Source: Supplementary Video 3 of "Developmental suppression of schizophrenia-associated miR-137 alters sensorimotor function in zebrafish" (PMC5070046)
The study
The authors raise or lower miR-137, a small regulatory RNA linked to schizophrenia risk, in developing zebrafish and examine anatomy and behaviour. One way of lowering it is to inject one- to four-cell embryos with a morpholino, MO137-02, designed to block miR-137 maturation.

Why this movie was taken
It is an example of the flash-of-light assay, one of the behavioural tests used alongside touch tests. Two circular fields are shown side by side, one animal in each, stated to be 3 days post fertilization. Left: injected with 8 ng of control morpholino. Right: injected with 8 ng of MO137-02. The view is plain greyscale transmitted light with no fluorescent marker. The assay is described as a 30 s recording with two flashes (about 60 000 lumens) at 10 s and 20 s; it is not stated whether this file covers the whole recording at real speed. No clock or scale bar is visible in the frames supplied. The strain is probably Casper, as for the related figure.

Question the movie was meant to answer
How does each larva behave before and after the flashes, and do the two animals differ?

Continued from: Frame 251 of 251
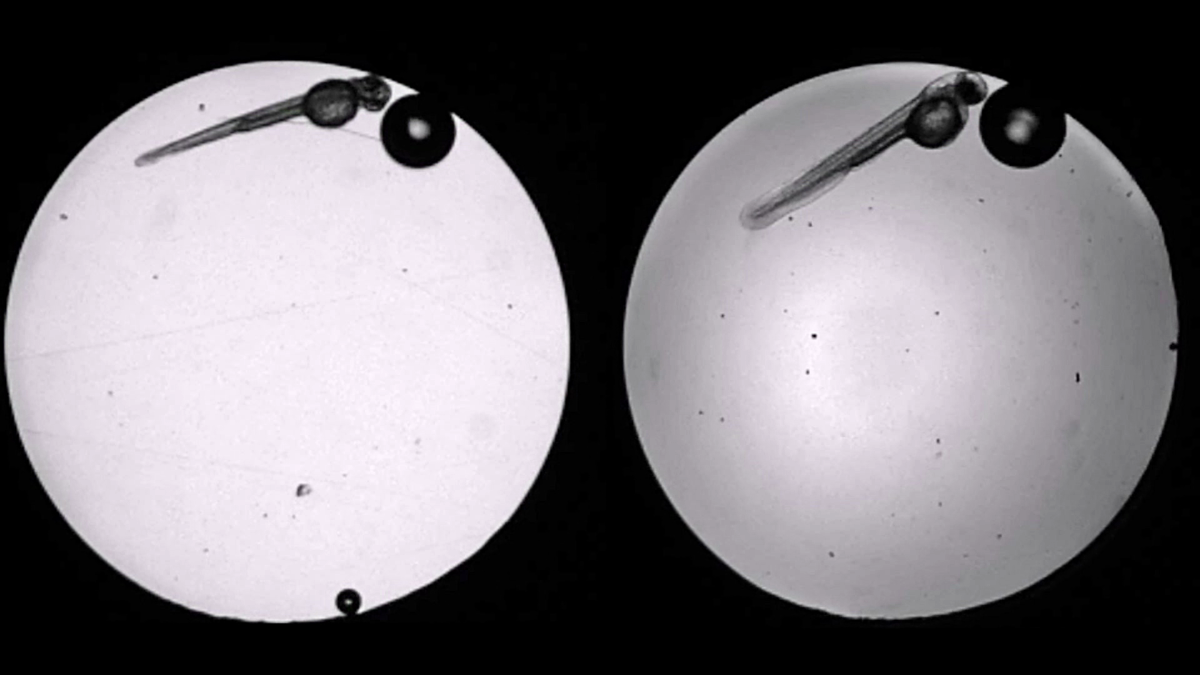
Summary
In each fish, light-sensitive cells, brainstem neurons, spinal circuits and trunk muscle must work in sequence to turn light into swimming. Both fish rest, straight and still, through frame 58, with hearts beating about once every ten frames. Published heart rates for this age (137 to 171 beats per minute, PMC13262856) make each frame about 36 to 45 ms, so the file is a 9 to 11 s excerpt. A flash is marked in both dishes at frames 59 to 61 by what looks like an editing effect, and neither fish shows a definite immediate response. The morphant begins moving at frame 74, the control at frame 92, probably 0.5 to 0.7 s and 1.2 to 1.5 s after the mark. A slow photomotor response driven by brain opsins is possible, especially for the control, but the sensory route is unresolved and spontaneous movement is not excluded.

The control starts with a strong one-sided bend, then beats to both sides, as expected when its spinal cord alternates left and right drive. It swims in several bouts, pausing at frames 106 to 108, 127 to 131, 137 to 148 and 162 to 184; its last swim, begun at 185, ends by 212. The morphant folds into a C at frame 81, then sustains nearly continuous beating, held up at the wall at first but travelling along it by frame 135. It stops by frame 146 and rests to frame 251, its heart still beating.

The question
The movie answers partly. Both fish are still before the marked flash (frames 1 to 58) and swim only after a delay, as expected if both respond to light. They differ: the morphant starts about 18 frames earlier and swims in one long bout (frames 74 to 145), then stays still; the control starts later and alternates swimming with rest until about frame 211. The morphant can therefore generate alternating, propulsive swimming, and this fish shows neither paralysis nor lasting hyperactivity. One fish per treatment, frequent wall contact and changes in body roll prevent crediting the difference to MO137-02. No second flash appears; one 10 s after the first would probably fall beyond the file, so repeat responsiveness is untested. Without a clock, delays in seconds rest on an assumed normal heart rate.

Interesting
1. Both fish look younger than the stated 3 days, with large yolks and, in the control, a flexed head; controls given the same age in the study's touch-test movie have straighter heads and smaller yolks. Slow development could favour brain-opsin responses over visual startle. Moderately confident about the appearance, less about the cause. Stage siblings by head-trunk angle, and flash eyeless fish.

2. The morphant's long bout and roughly 105-frame rest could reflect altered termination of swimming followed by inhibition or fatigue. Low confidence, from one pair. Compare bout lengths in many fish, with miR-137 rescue or mutants, record motor-nerve activity, and give second flashes at graded intervals.

3. At frames 109 to 111 the control, resting along the wall, coils tightly and swims off without a visible flash, resembling an escape; it bends strongly and coils again at frames 187 to 190. Touch or lingering arousal might have recruited Mauthner-type neurons. The movements are clear; their trigger is uncertain. Repeat in wider dishes at higher frame rates, and image calcium in hindbrain and touch neurons.

